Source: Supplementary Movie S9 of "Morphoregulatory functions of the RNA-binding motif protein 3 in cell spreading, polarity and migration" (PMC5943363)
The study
The authors raise or lower the level of RBM3, a cold-inducible RNA-binding protein, in cultured cells and examine cell shape, spreading and movement.

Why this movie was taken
It belongs to a scratch-wound assay. NIH 3T3 mouse fibroblasts were grown to near confluency on fibronectin-coated glass, a toothpick was dragged across to leave a cell-free gap about 300 µm wide, and the gap was filmed live at 35–37 °C, 5% CO2. Movies S8 and S9 are cited together for control (EGFP-transfected) and RBM3 knockdown (siRNA) cells; from that order this one is probably the knockdown, but its caption does not say. Single greyscale panel, with the gap running across the middle. The imaging mode is not stated and no marker is named for the grey levels. 74 frames; the interval is probably 5 min (given for the paper's other live imaging) but is not confirmed here. No clock or scale bar is visible.

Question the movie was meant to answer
How do the cells along the two edges of the scratch behave over time, and does the cell-free area change?

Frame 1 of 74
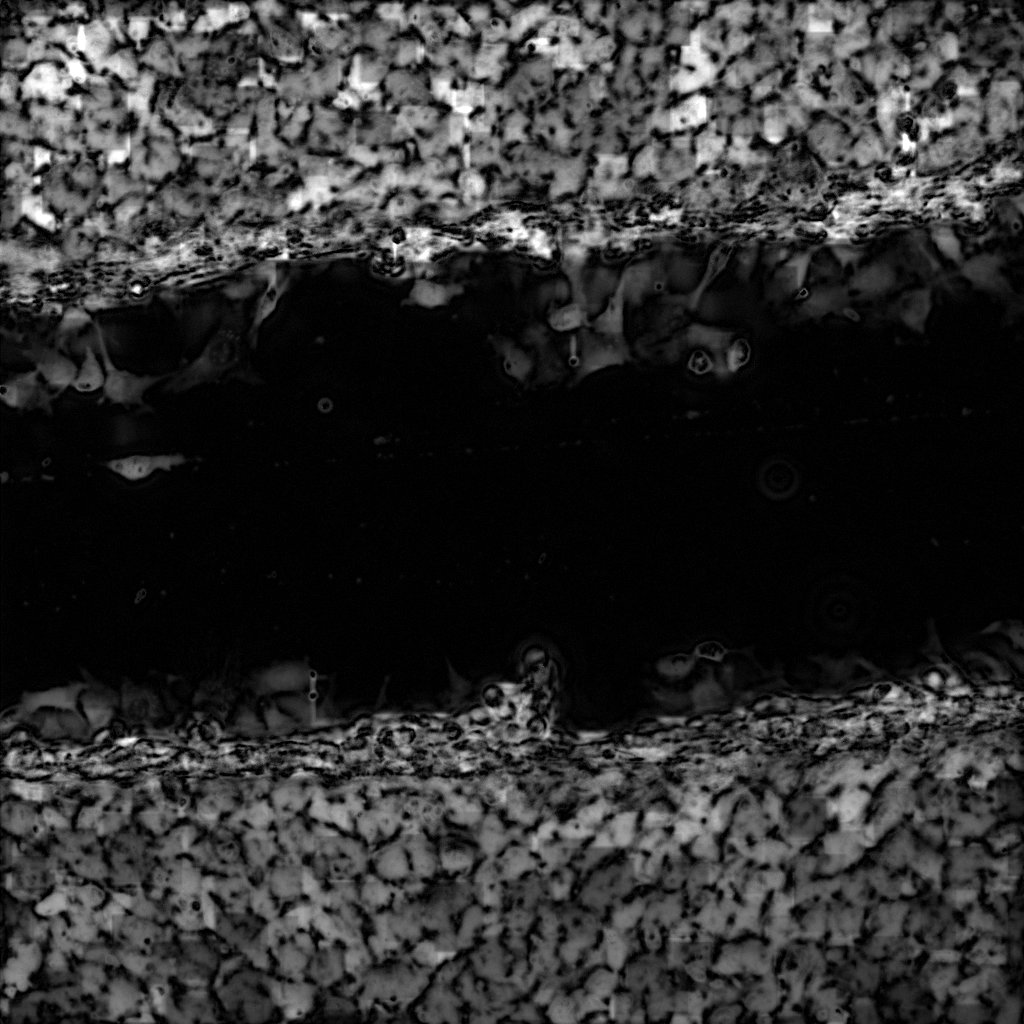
Two dense sheets of NIH 3T3 fibroblasts face each other across a strip cleared by the toothpick, and the cells at their margins now have free space on one side. Fibroblasts normally answer this release from crowding by polarising toward the space: Rac-driven actin assembly pushes out a lamellipodium, integrins grip the fibronectin, and myosin II pulls up the rear. They usually advance as loosely connected individuals rather than as a sealed sheet. The experiment asks whether changing RBM3, which binds RNA and influences translation, alters that response; this is probably the knockdown, but one movie cannot show the effect without its control.

The gap is still largely empty, but the response seems to have begun. Low, spread cells already lie beyond both margins, more extensively along the upper one, where several keep thin processes trailing back to the sheet, as migrating fibroblasts do. Some may instead be survivors of the scrape. The margins themselves are compact bands of crowded material running parallel to the scratch, probably cells and matrix heaped up by the toothpick, so leaders may have to emerge from beneath or through them. One isolated, elongated fibroblast sits inside the gap along a faint line, possibly a scrape mark guiding its shape. If grey level reports optical thickness, the dim leaders are the thinnest cells here.

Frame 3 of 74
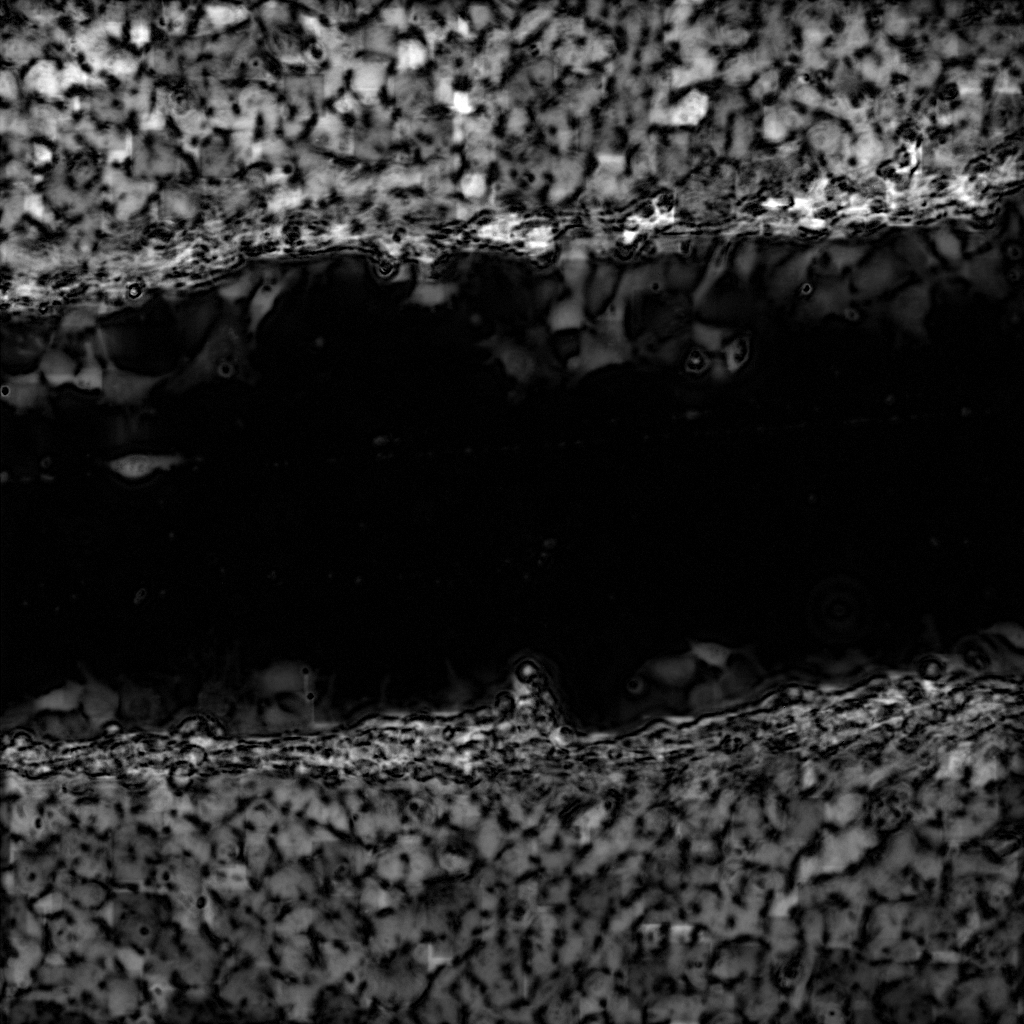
The fibroblasts are remodelling locally while their overall front barely advances. Leaders beyond the upper margin occupy nearly the same ground, and the isolated cell stays put and elongated. If frames are 5 min apart, about 10 min have passed, too little for a fibroblast to travel far, because new adhesions must mature and the rear must release before the body moves.

Shape changes are clearer. Beside the lower margin, a cell with a rounded, sharply outlined edge now looks broader and smoother, consistent with respreading on fibronectin. The heaped clump on that margin narrows progressively and its outline tightens, possibly through actomyosin contraction and cell-cell adhesion, though loss of loosely held cells would look similar.

The dense sheets' brightness fluctuates in straight-edged patches, probably from image reconstruction, so grey level there is not a safe measure of thickness. Neither this slow start nor the respreading can yet be attributed to RBM3.

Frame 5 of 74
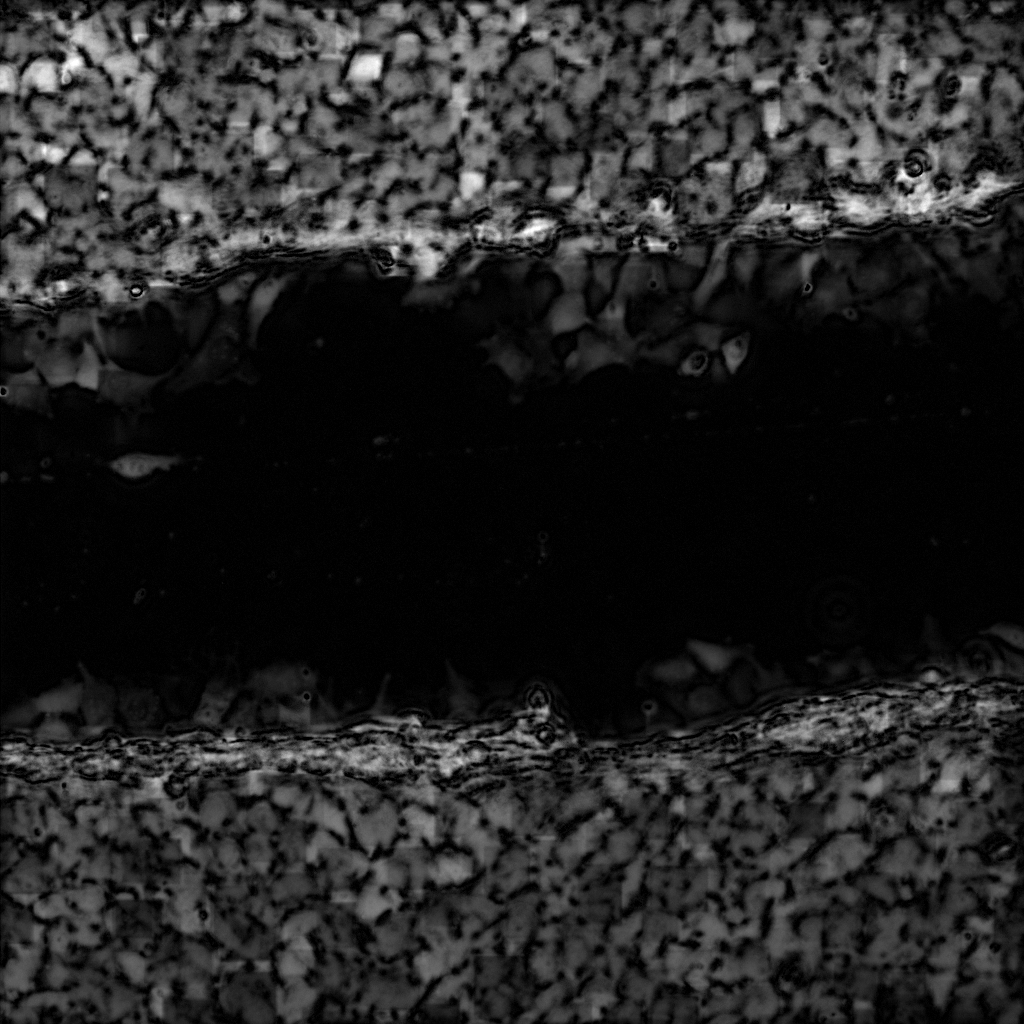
The heaped margins are settling and compacting while the leading cells still gain almost no ground. On the lower margin, the clump that stood out into the gap sinks steadily back toward the band, losing roughly 40% of its projection. This supports contraction or reintegration of adherent material over simple loss of loose cells, though shedding could contribute. Along the upper margin, the finely layered strip becomes narrower and smoother while its gap-facing edge stays in place. Its cells are probably flattening or being drawn together by actomyosin tension, but a focus or reconstruction change could also smooth the texture.

At the free edge of the upper leaders, one of two compact, rounded cells opens into a wedge within a single step, while its neighbour stays round; it is probably respreading as new integrin adhesions take hold of the fibronectin. Elsewhere, leaders are probing more than travelling: pointed processes stand out a little more clearly along the lower margin, and an upper leader shows several short points. These fit protrusions testing the substrate before committed translocation. The isolated fibroblast remains elongated in place, and the cell-free area is essentially unchanged.

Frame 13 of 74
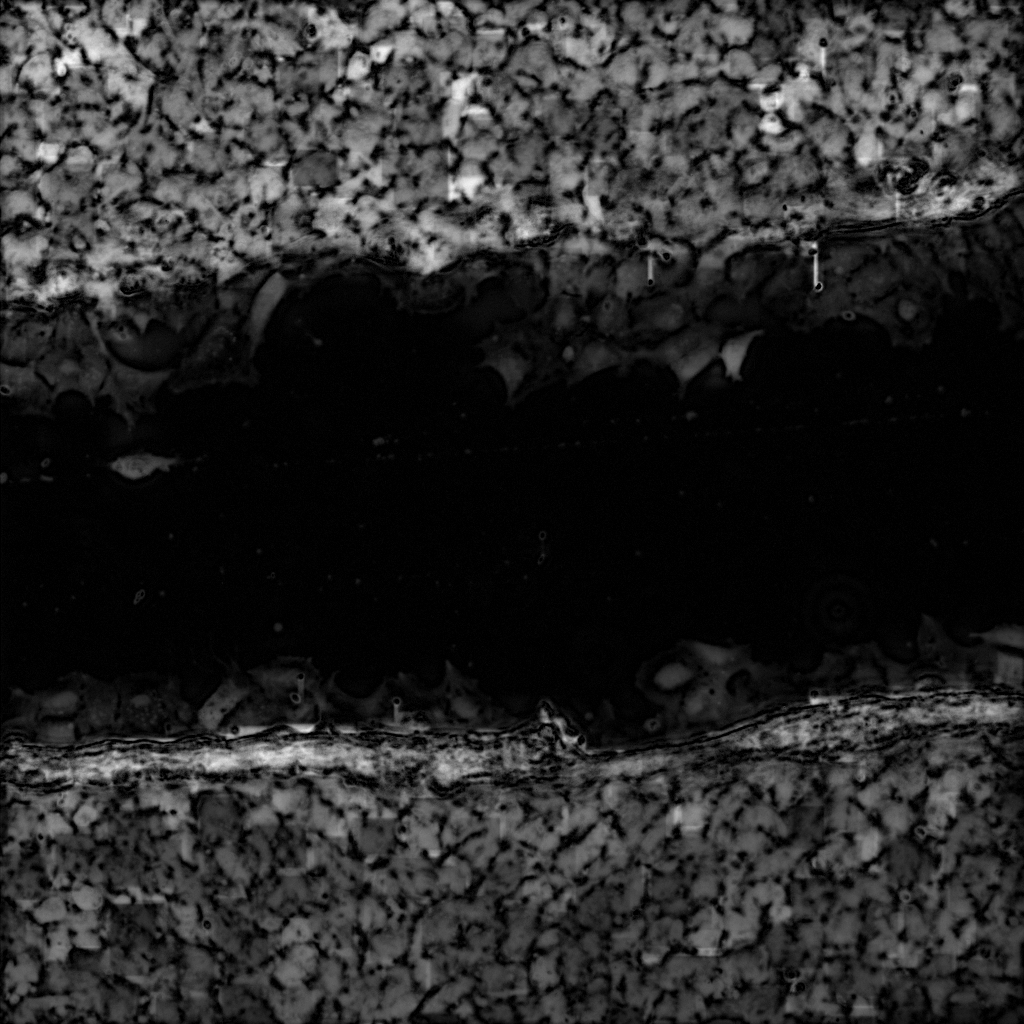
The leaders are now spreading and building traction against the fibronectin, but this gains them little ground over what would be about 40 min. At the free edge of the upper leaders, the cell that had already opened into a wedge stretches into a taller, tapered shape with a concave side, and its still-rounded neighbour then broadens into a pointed, polygonal cell. Respreading like this probably means new integrin adhesions are forming as actin pushes the edge outward. The scalloped edges between points suggest membrane pulled taut between adhesions by actomyosin.

Protrusion is uneven. A leader near the isolated fibroblast extends a slender process into the gap, and a lower-margin spike broadens at its base, while most neighbours hold position. A curved cell bordering the upper bay becomes more distinct and stretched, still tied to the margin. The upper heaped strip continues to merge into its sheet, whereas the lower band persists.

The isolated fibroblast stays put, so the gap shrinks only at scattered points.

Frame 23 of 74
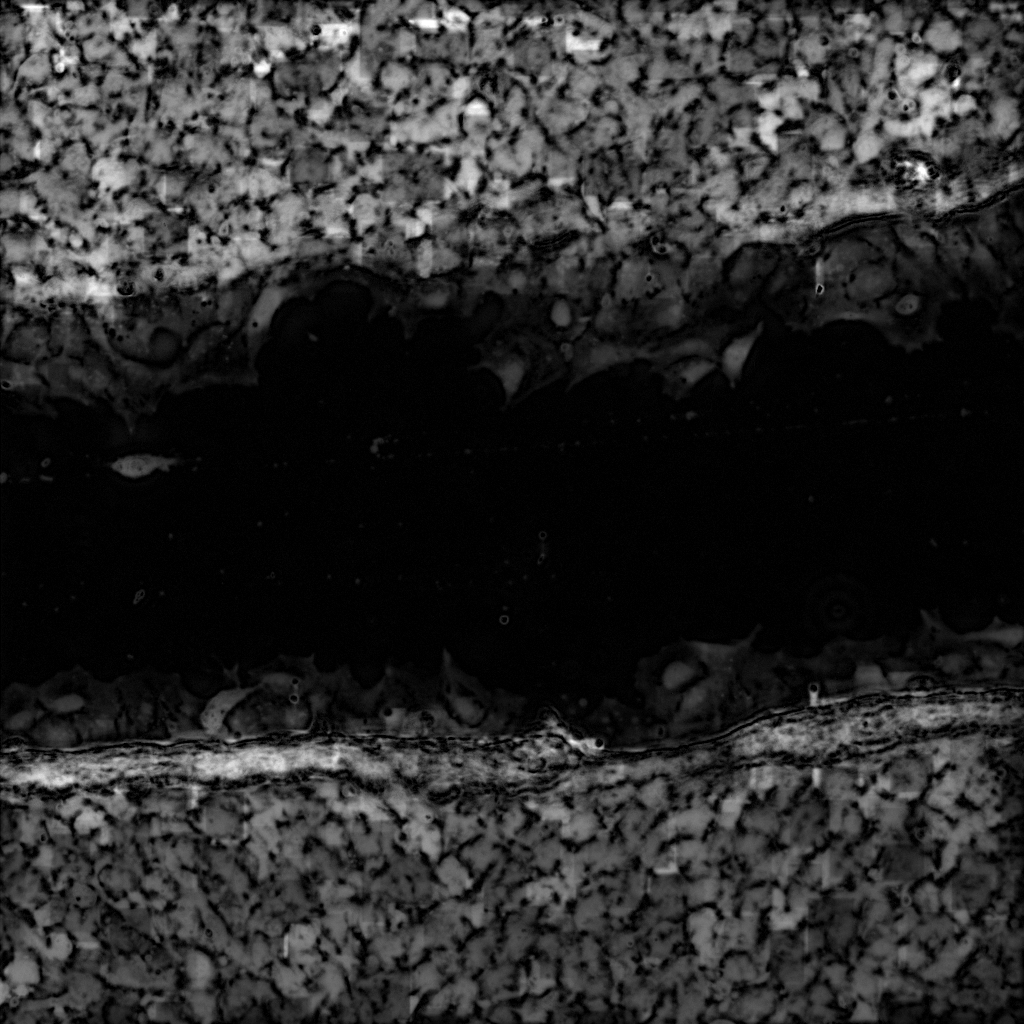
The fibroblasts are consolidating the ground they already hold, filling openings behind the front, while the lower edge creeps forward along about half its length over what would be about 50 min. In the upper left, a cell-free pocket enclosed by leaders shrinks steadily as low cells spread in from its rim. Short protrusions probably suffice here because neighbours surround the space, whereas entering the gap requires moving the whole cell and releasing its rear. Along the bay, the outer edge between two points stays taut, as expected if anchored adhesions resist actomyosin pull.

On the lower side, one spike lengthens and sharpens, and a cell farther along the margin extends a tapered process into the gap. A rod-like cell near the band becomes curved and tapered, suggesting repolarisation. The heaped clump flattens further along the band, and low cells become more evident beside it. Together these gains narrow the gap by only about 2% of its starting width.

The slender process facing the isolated fibroblast persists without reaching it, and that cell remains stationary. Protrusion therefore still outpaces translocation; without the control, this cannot be assigned to RBM3 loss.

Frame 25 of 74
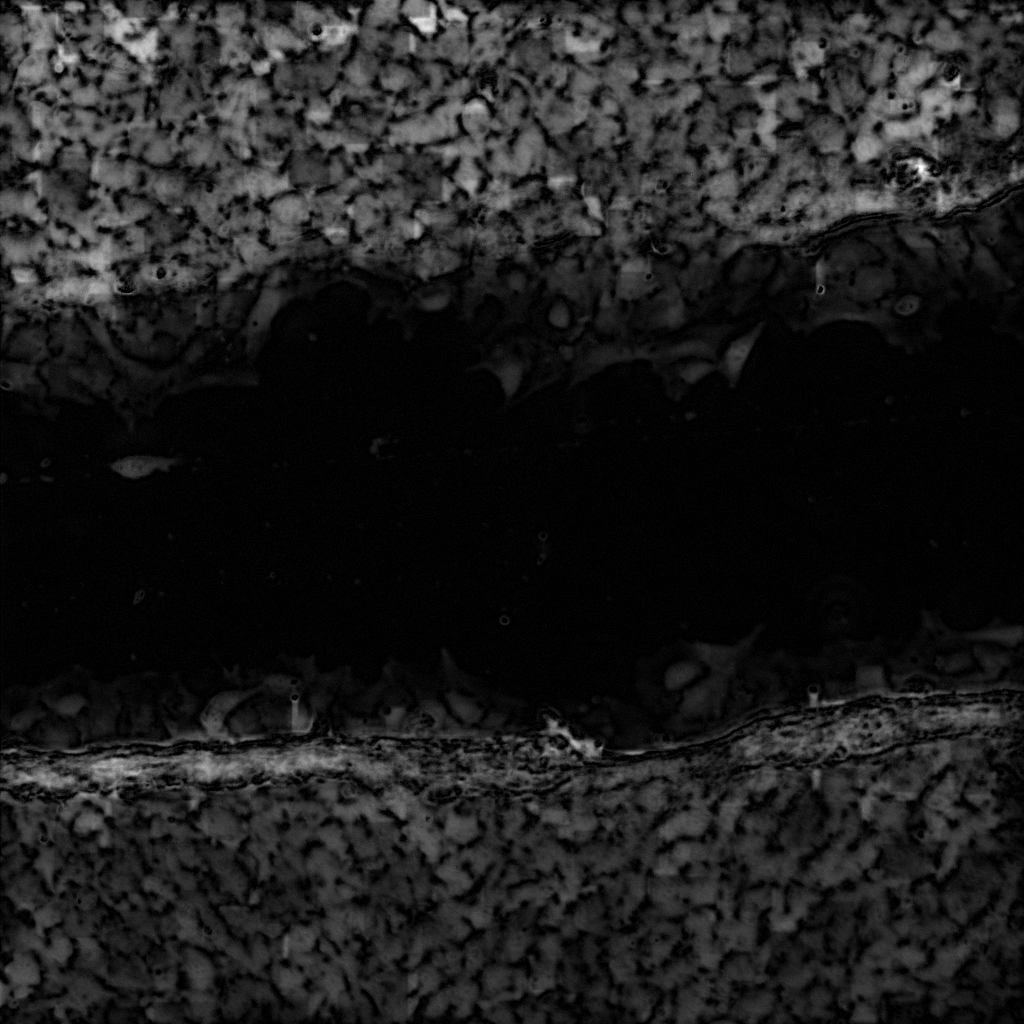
The fibroblasts hold their positions over what would be about 10 min, with no measurable loss of cell-free area. The process facing the isolated cell keeps its tip in the same place, the taut edge along the upper bay keeps its curve, and the lower-margin spikes neither lengthen nor retract. Their persistence suggests that adhesions to fibronectin are holding these protrusions in place, since unattached ones would probably fold back or retract within minutes. Stable attachment without rear release would leave the cell bodies where they are, as seen here, though the interval is too short to call this a migration defect.

Both sheets, the leaders and the isolated cell dim together in the last frame without changing outline, while the bare gap grows noisier, so this is probably a loss of focus or signal rather than cell thinning. The remnant of the lower clump stays bright against this and looks more ragged; it may be rearranging or loosening, but reconstruction errors are likely in such thick material.

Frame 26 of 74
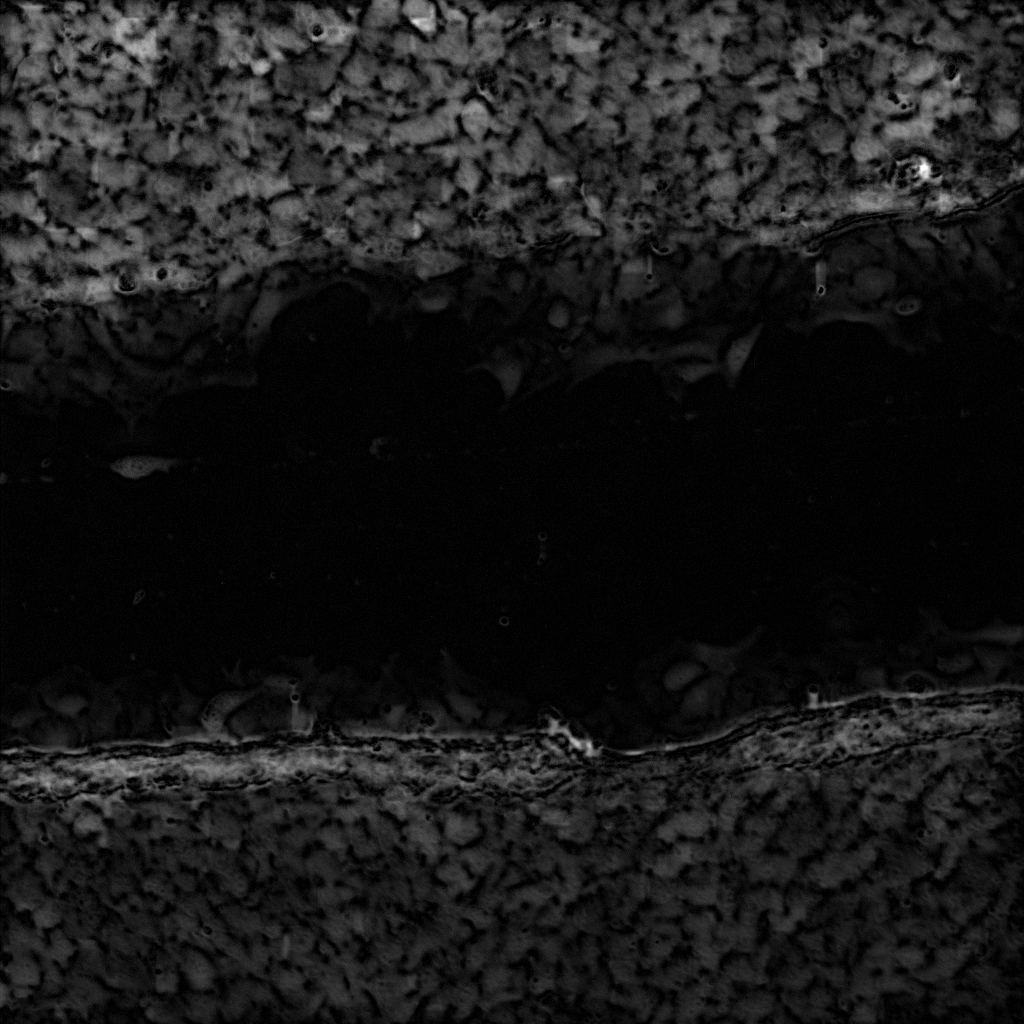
The fibroblasts hold their adhesions and shapes over this single step, probably about 5 min, and the cell-free area does not measurably change. The process facing the isolated cell keeps its tip and broad base, the bay beside it keeps its taut curve, and the isolated fibroblast neither shifts nor rounds up. Anchored protrusions under steady actomyosin tension would look like this. Actin may still be turning over inside them, but its assembly is not producing net advance. One step is too short to show whether rear release is failing, or whether RBM3 has any part in it.

The sheets and leaders dim again with their outlines intact, and the fine specks on the glass fade with them, which fits worsening focus or signal better than flattening. That makes the faintest lamellipodia harder to see, so an apparent loss of thin edge here should not be read as retraction. The ragged clump on the lower margin stays attached, with no clear sign of further loosening.

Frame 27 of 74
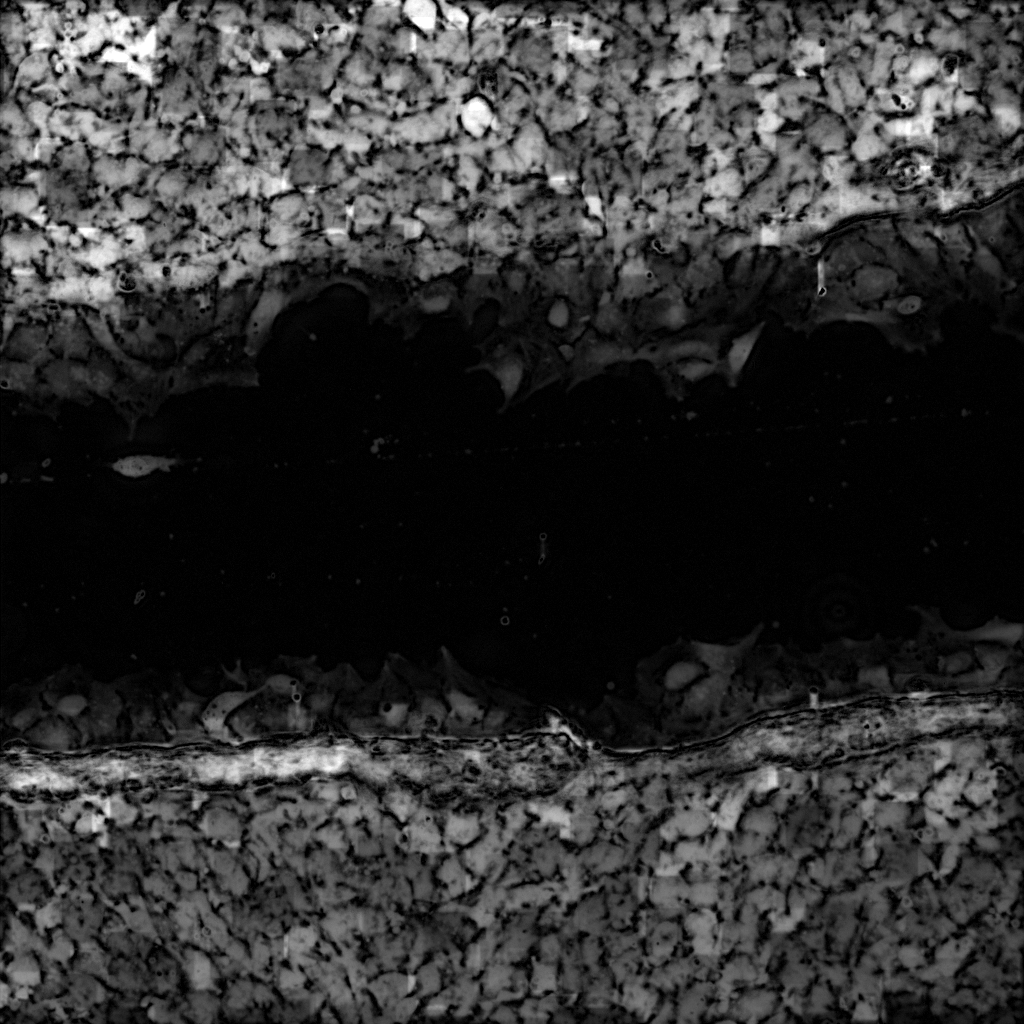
The fibroblasts keep their positions and shapes over this step, and the cell-free area does not measurably change. The sheets, leaders and isolated cell all brighten together within unchanged outlines. A whole population could hardly thicken this evenly in what is probably 5 min, so the earlier dimming was not cell thinning. Fine specks on the glass sharpen beyond their level before the dimming, and the bare gap becomes quieter, so restored focus or signal is the best explanation, and grey levels should not be compared across this step.

With contrast restored, the low lamellae along the lower margin are clearly still there, drawn into several points with concave edges between them, so the leaders did not retract while they were dim. That shape fits anchored tips with actomyosin tension pulling the membrane between them. The process facing the isolated cell still stops short of it, and a cell lining the upper bay stays stretched along its rim.

The lower-margin clump looks smaller and less ragged, but with focus changing this is weak evidence of compaction or loss.

